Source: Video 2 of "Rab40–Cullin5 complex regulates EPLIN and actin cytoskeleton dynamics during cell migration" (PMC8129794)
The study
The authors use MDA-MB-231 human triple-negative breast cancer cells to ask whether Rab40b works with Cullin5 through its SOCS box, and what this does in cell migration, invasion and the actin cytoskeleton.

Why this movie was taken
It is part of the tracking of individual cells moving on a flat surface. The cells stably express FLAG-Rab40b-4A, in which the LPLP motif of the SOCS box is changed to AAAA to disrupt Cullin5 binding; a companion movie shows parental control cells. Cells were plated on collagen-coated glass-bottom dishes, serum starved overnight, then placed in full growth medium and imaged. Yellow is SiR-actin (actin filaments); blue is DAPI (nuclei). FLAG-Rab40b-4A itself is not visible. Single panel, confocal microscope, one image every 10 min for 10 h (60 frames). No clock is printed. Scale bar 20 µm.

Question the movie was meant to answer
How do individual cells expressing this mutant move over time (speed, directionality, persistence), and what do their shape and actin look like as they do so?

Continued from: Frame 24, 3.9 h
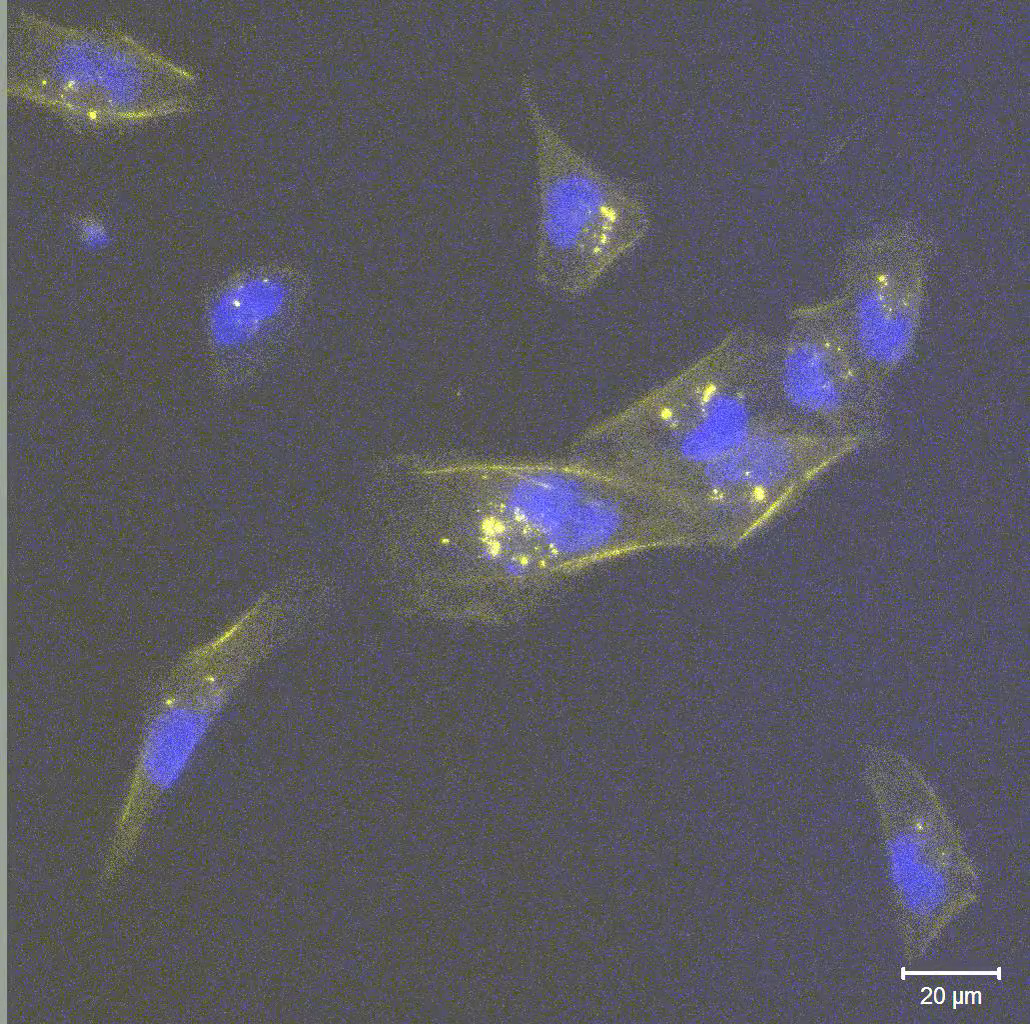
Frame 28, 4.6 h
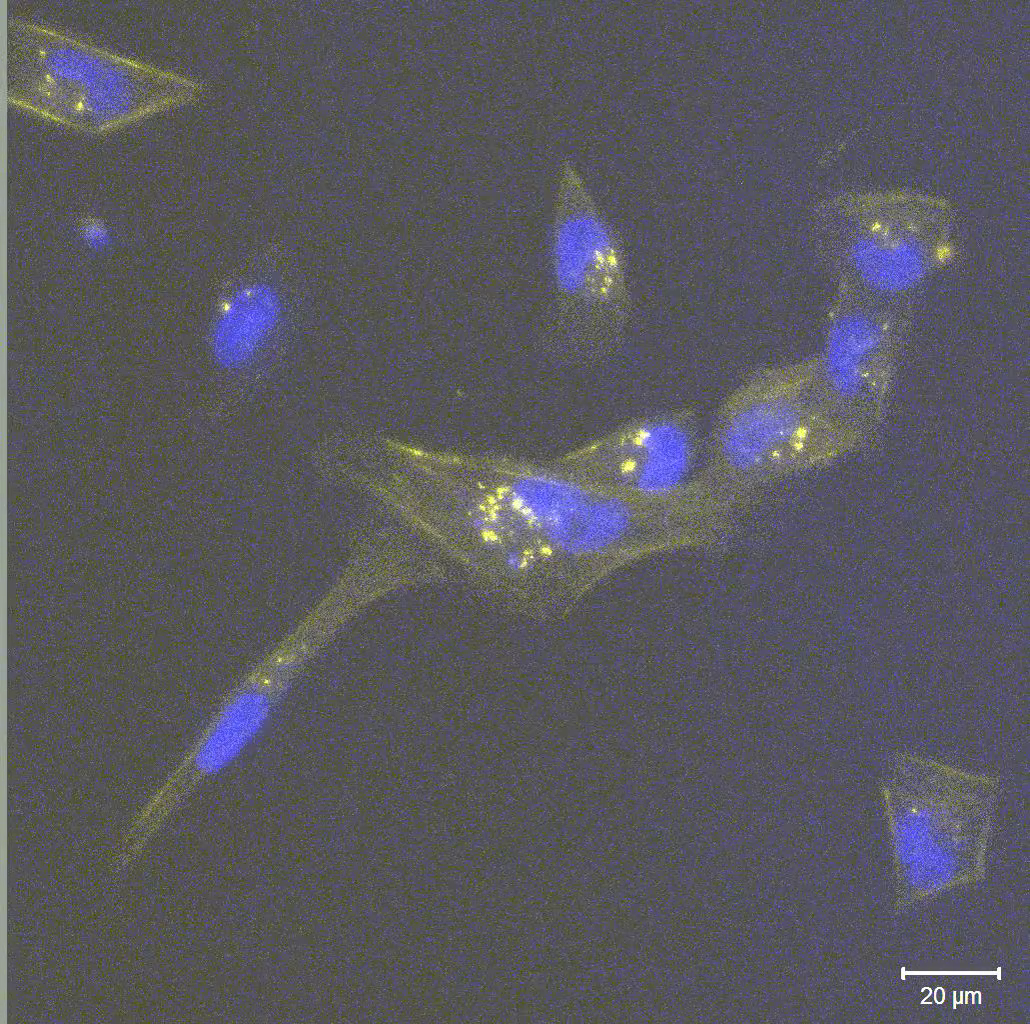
The spindle cell turns its thin process into productive movement, while the cluster comes apart by redistributing tension. The process reaches the large cell by about 4.2 h and fans out along it. The nucleus then jumps about 8 µm, mostly in the last 10 min, as a side corner lets go. Its tail tip barely moves, so rear release still lags. Meanwhile the large cell's broad veil gives way to an oblique edge cable beside the newcomer, perhaps a contact-triggered switch from branched actin to contractility. A veil later appears at its far tip, but its nuclei hardly move.

In the cluster, the thick outer-edge cable fades by 4.4 h and its corner retracts. A gap then opens between the two central cells as one nucleus shifts about 12 µm toward the large cell. The outermost cell advances about 12 µm, then gains a transverse front cable.

The upper single cell resumes travel, replacing its front cable with a veil as its tail retracts. The lowest cell becomes cable-bounded on several sides and moves little.

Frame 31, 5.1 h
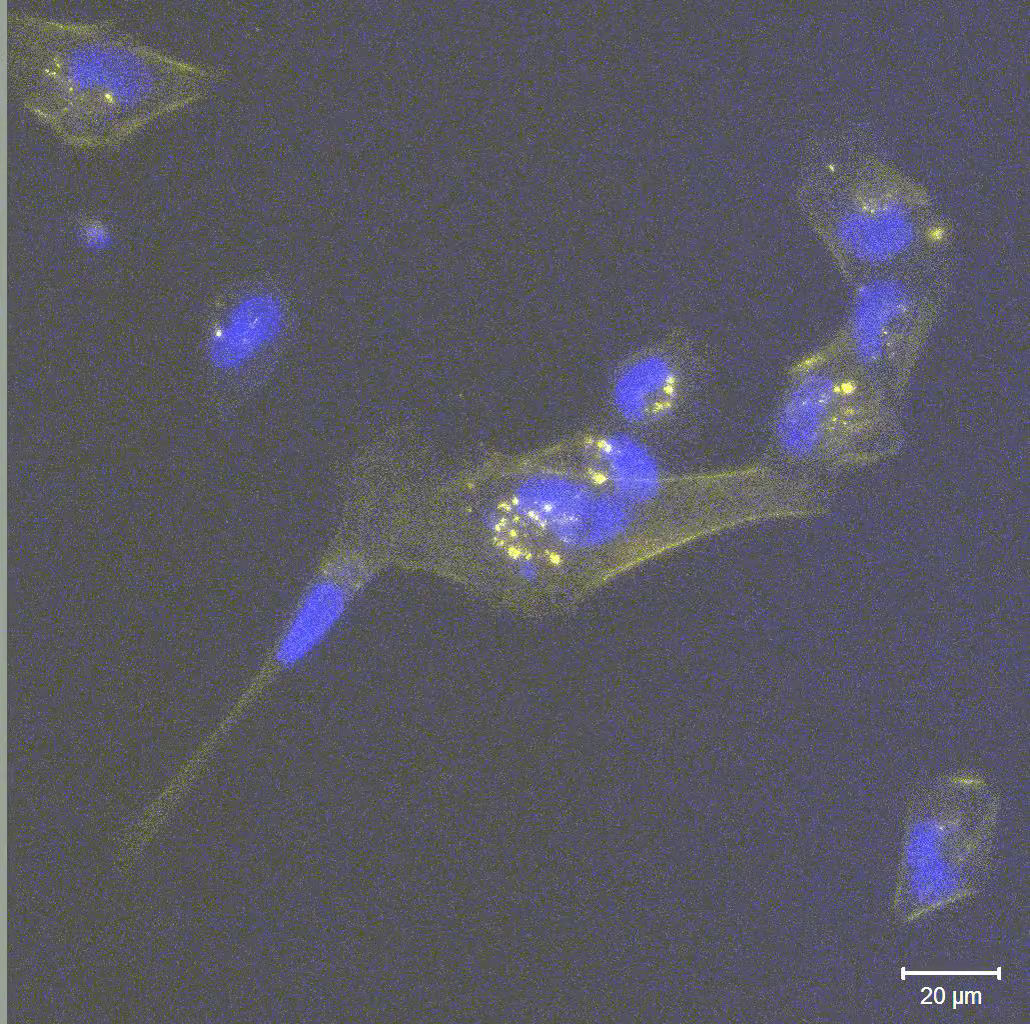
The spindle cell and the large cell trade territory. Within 10 min the large cell drops the end touching the newcomer, pulling back about 25 µm, so the far-tip veil I noted at 4.6 h led nowhere. The spindle cell's fan probably then spreads into the freed ground, though their boundary is unclear. Its nucleus advances about 27 µm while the tail tip stays anchored and the tail thins, supporting lagging rear release.

The large cell instead extends about 20 µm toward the cluster between strengthening flank cables. Its nuclei barely move, so it has reversed protrusion without travelling, perhaps through contact inhibition. The gap between the central cells widens as their nuclei shift apart by about 7 and 10 µm. The outermost cell replaces its transverse cable with a veil.

The upper single cell is the fastest mover. It releases its tail and compacts by 4.7 h, its nucleus jumping about 16 µm; in the last 10 min it darts about 15 µm sideways, ending close to the nearest cluster cell while still compact and cable-poor. The kite cell hardly moves.

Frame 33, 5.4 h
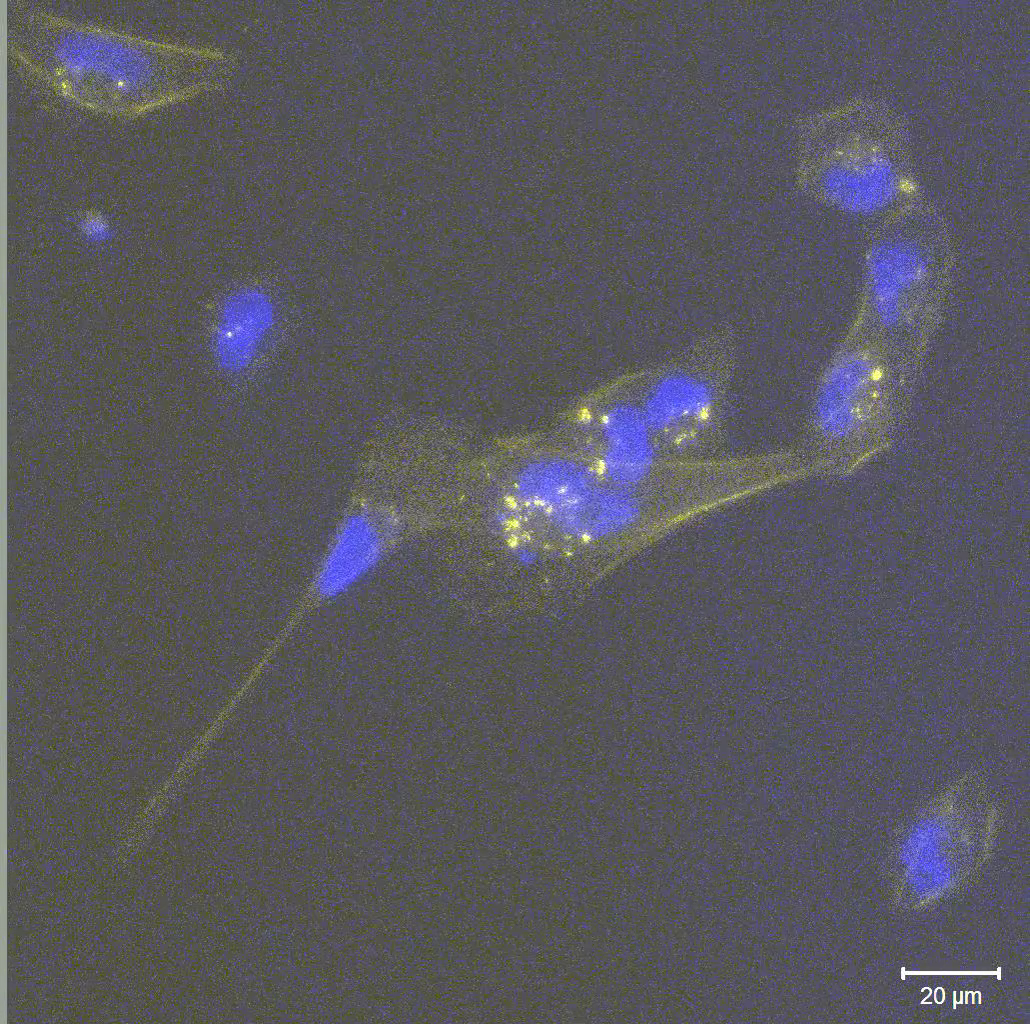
The outer cluster cells now move as a file, pulling away from the large cell while a narrow contact still links them. All three nuclei shift about 7-8 µm in the direction the outermost cell leads. It loses its flank cable, keeps a thin veil ahead and narrows its contact with the follower. The gap-facing cell loses its inner edge cable and elongates, probably as contractile bundles disassemble to let it follow. The large cell's blunt extension tapers into converging cables ending at that cell, consistent with tension on the link, yet its two nuclei barely move.

The spindle cell keeps its heading: its nucleus advances about 14 µm while its tail tip stays nearly fixed and the tail thins, so front traction still outpaces rear release.

The upper single cell joins the group. By 5.2 h it lies against the cluster cell next to the large cell, and by 5.4 h its nucleus has moved about 8 µm toward the gap, with a pointed veil ahead and its puncta on the gap side. The lowest cell replaces its transverse cable with a veil, but its nucleus hardly moves.

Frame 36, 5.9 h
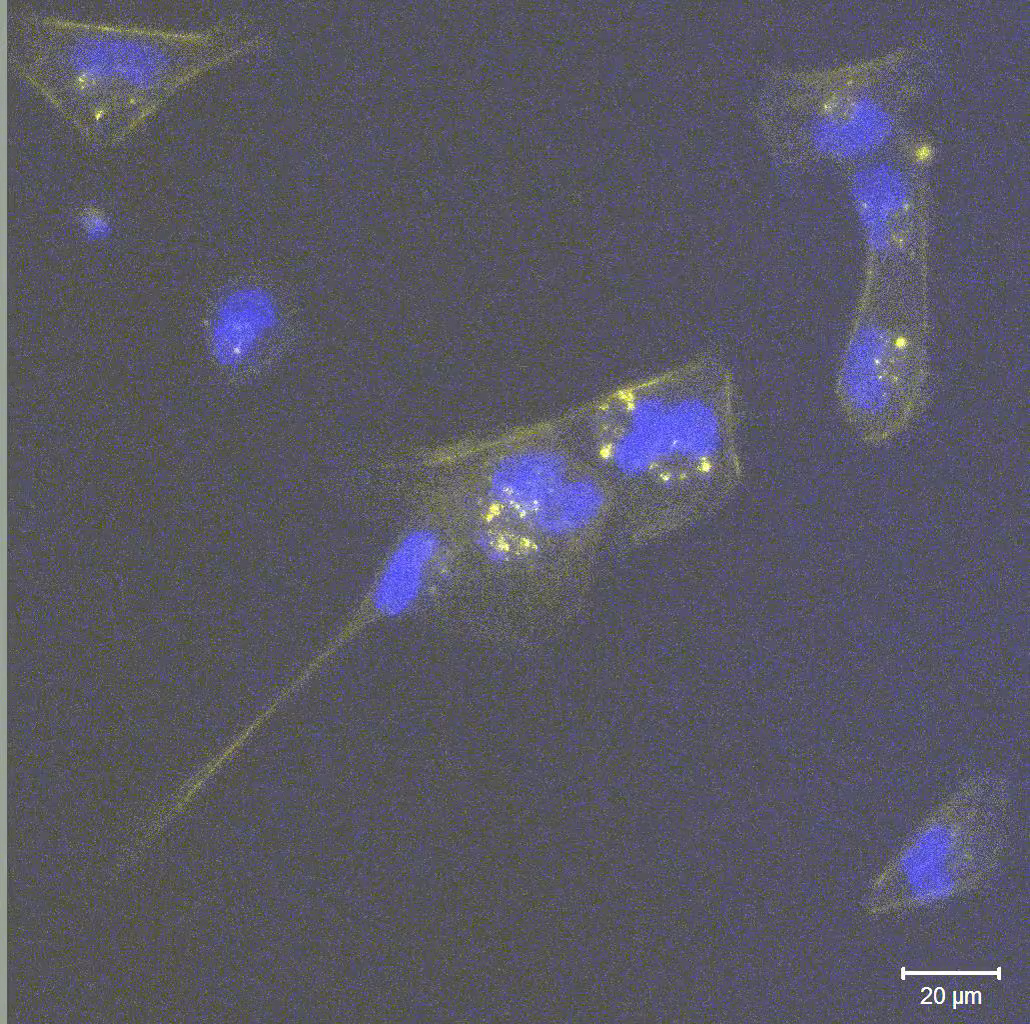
The tension on the bridge to the large cell ends in detachment. Within the first 10 min the large cell's extension recoils by roughly 40 µm, leaving short, bright actin bundles beside its nuclei that fade by 5.8 h. This supports a contractile link, with collapsed cables then disassembling. Its nuclei retreat only about 5 µm, so most of the recoil is peripheral.

The released file keeps going: its three nuclei advance about 7-15 µm, least at the rear, where the cell's corner detaches and rounds off by 5.8 h. The leader broadens and gains a transverse front cable.

The newly arrived single cell and the cluster cell it joined now sit as a close pair beside the large cell, their nuclei nearly touching. The pair spreads a veil into the vacated side, then edges it with a cable. Along the opposite side a nearly continuous cable forms as the spindle cell's fan shrinks, perhaps sharing tension across contacts. The spindle nucleus still advances about 12 µm, its tail anchored. The lowest cell polarizes, with a veil opposite a pointed tail, but barely travels.

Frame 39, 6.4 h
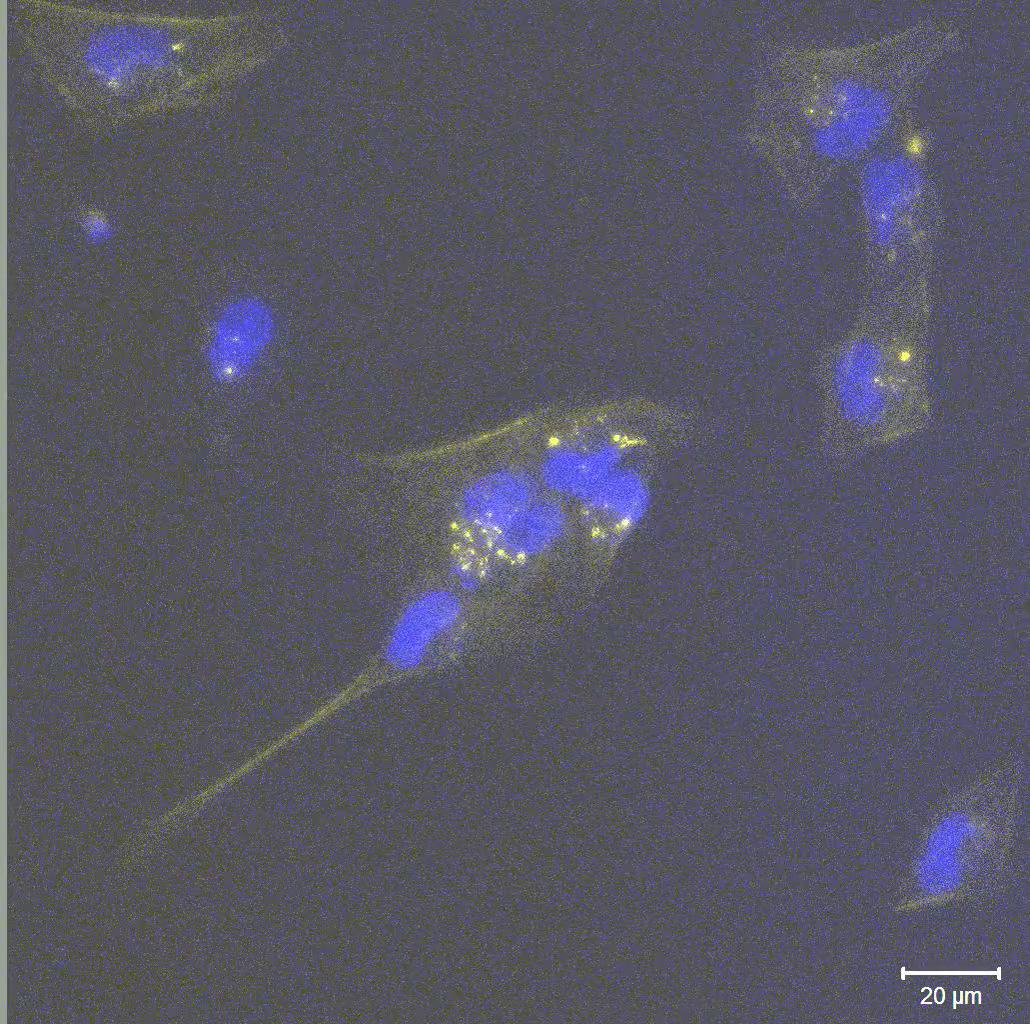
The group now pulls in from the side that lost its bridge, undoing the recent spreading there. In the close pair nearest the departed file, the cable edging its new veil disappears by 6.1 h. Its outer margin then withdraws and the two nuclei shift about 17 µm toward the large cell, ending close to the margin. Failure of the outer adhesions under contractile pull would explain this. The bright puncta travel with the nuclei, favouring vesicles over fixed adhesions. Along the opposite flank, the long cable loosens as a veil spreads beyond it, then re-forms farther out by 6.4 h.

The spindle cell loses its heading: its nucleus moves about 12 µm sideways while the tail tip stays anchored, so the tail swings and probably limits the direction of travel.

The file stalls. Its inner cable fades and the rear cell spreads, with its nucleus slipping slightly backward. The lowest cell, by contrast, withdraws its tail about 5 µm and its nucleus advances about 4 µm, a small step of coordinated travel.

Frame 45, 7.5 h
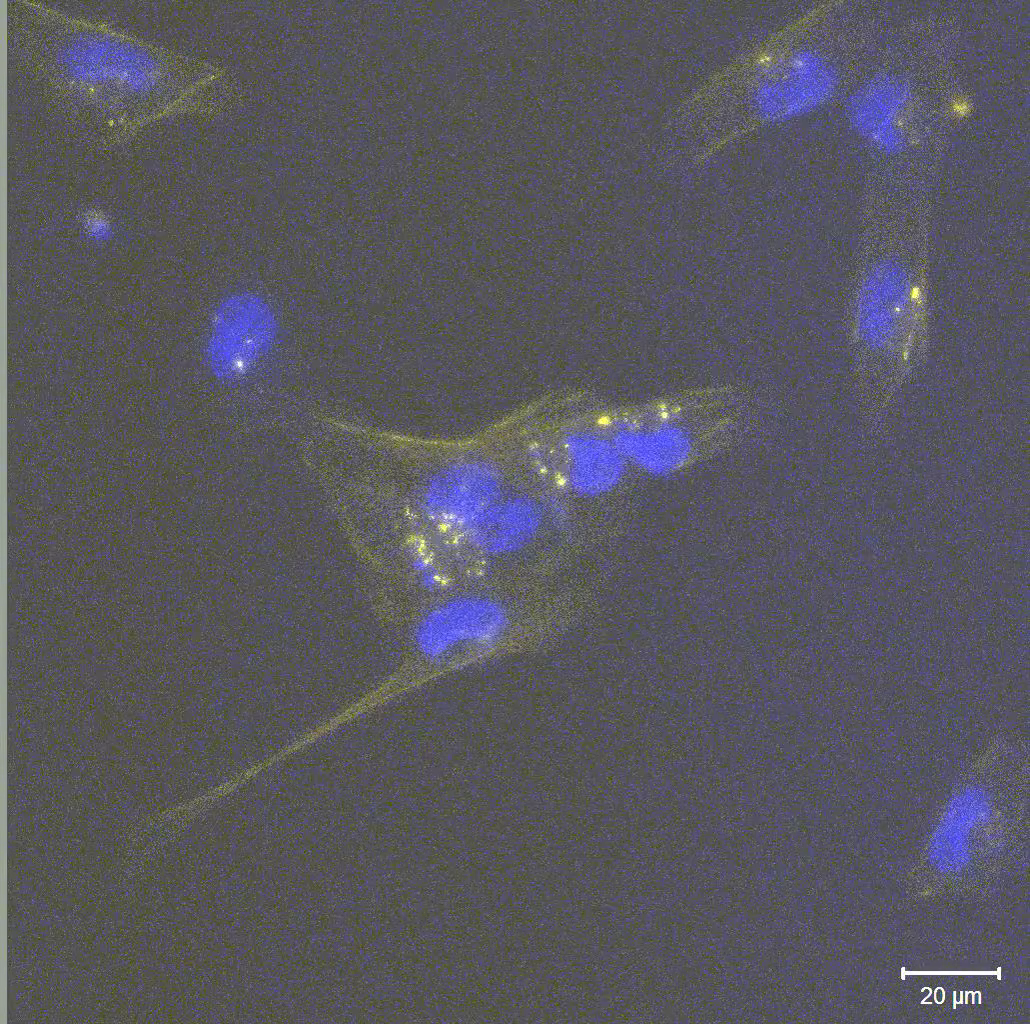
The cluster now spreads at two corners at once, so its pulls oppose each other and it gains area rather than travel. The close pair re-extends toward the departed file. By 6.9-7.1 h its veil is drawn into a point between two flank cables, then the two nuclei swing into line with it, the outer one moving about 12 µm. Contractile bundles along the flanks probably align both nuclei, so the neighbouring cells respond together although they met only after 5.1 h. The large cell pushes a thin corner the other way, its nuclei following 5-7 µm. A concave cable, typical of bundles spanning adhesions, lines the edge between the corners.

The spindle cell's tail tip stays anchored while its nucleus turns crosswise and shifts about 8 µm.

The file's stall was only a pause. The rear cell narrows into a cable-edged tail by 6.8 h, then withdraws it as its nucleus advances about 17 µm, so front and rear are coordinated here. The leader turns sideways, stretching between new edge cables. The cable-poor kite cell hardly moves.

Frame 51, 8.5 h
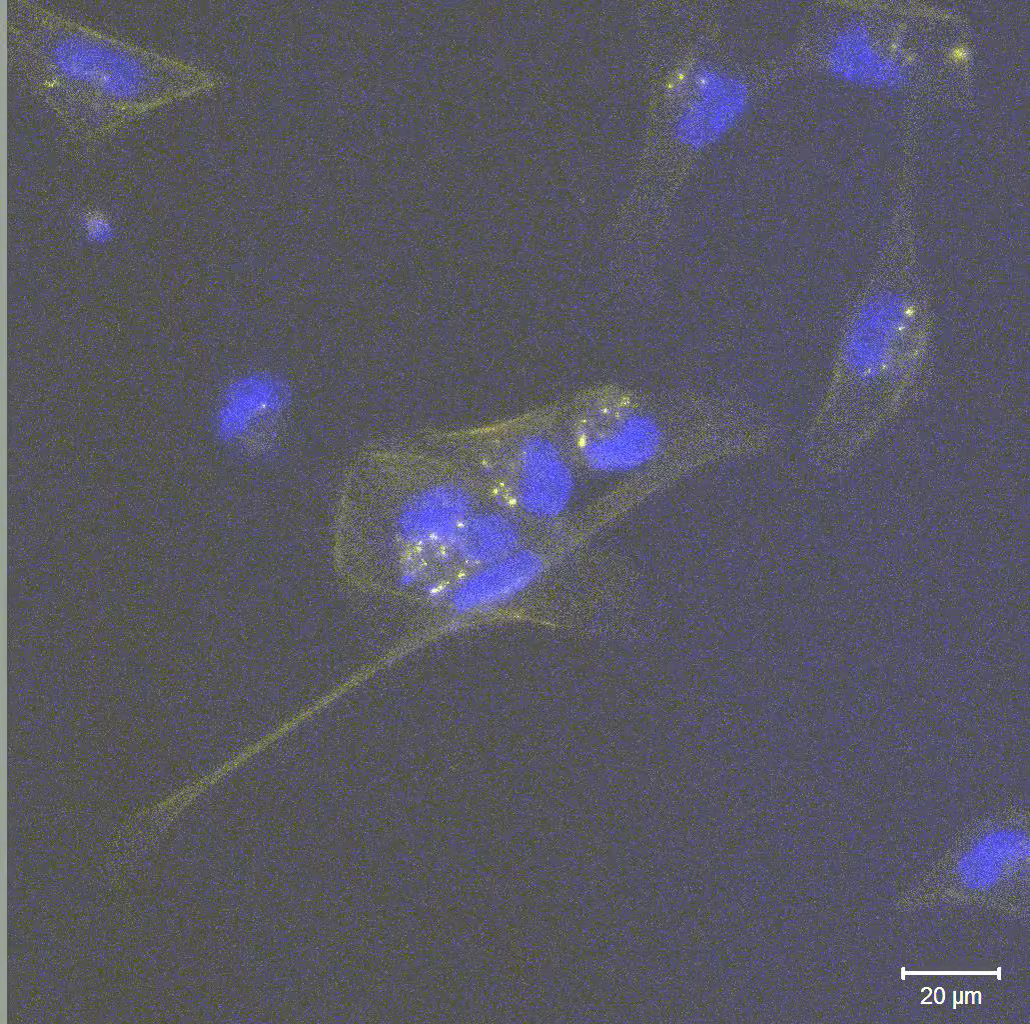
The file of migrating cells now pulls apart because its members protrude in different directions. The leader moves about 18 µm sideways and trades its edge cables for a thin veil, while the middle cell continues about 11 µm along the file's former heading. The rear cell reverses: it broadens toward the cluster, its nucleus slips back about 6 µm, and its link to the middle cell thins to a strand.

The spindle cell regains its heading. Its nucleus realigns with the tail and advances about 12 µm, and a straight process, probably its own, fans out past the cluster by 8.5 h. The tail tip remains anchored. Beside it, the close pair separates, the nuclei reaching about 24 µm apart at 8.0 h, each with its own puncta, as expected of two cells.

The large cell abruptly loses its thin corner after 8.3 h and rounds into a cable-lined arc, consistent with adhesion release. Next to it, the cable-poor kite cell begins to collapse: its nucleus lurches about 7 µm toward the cluster and its outline shrinks by about a third in the last 10-20 min, while the faint cytoplasm draws in around it. Loss of attachment is more likely than crawling.

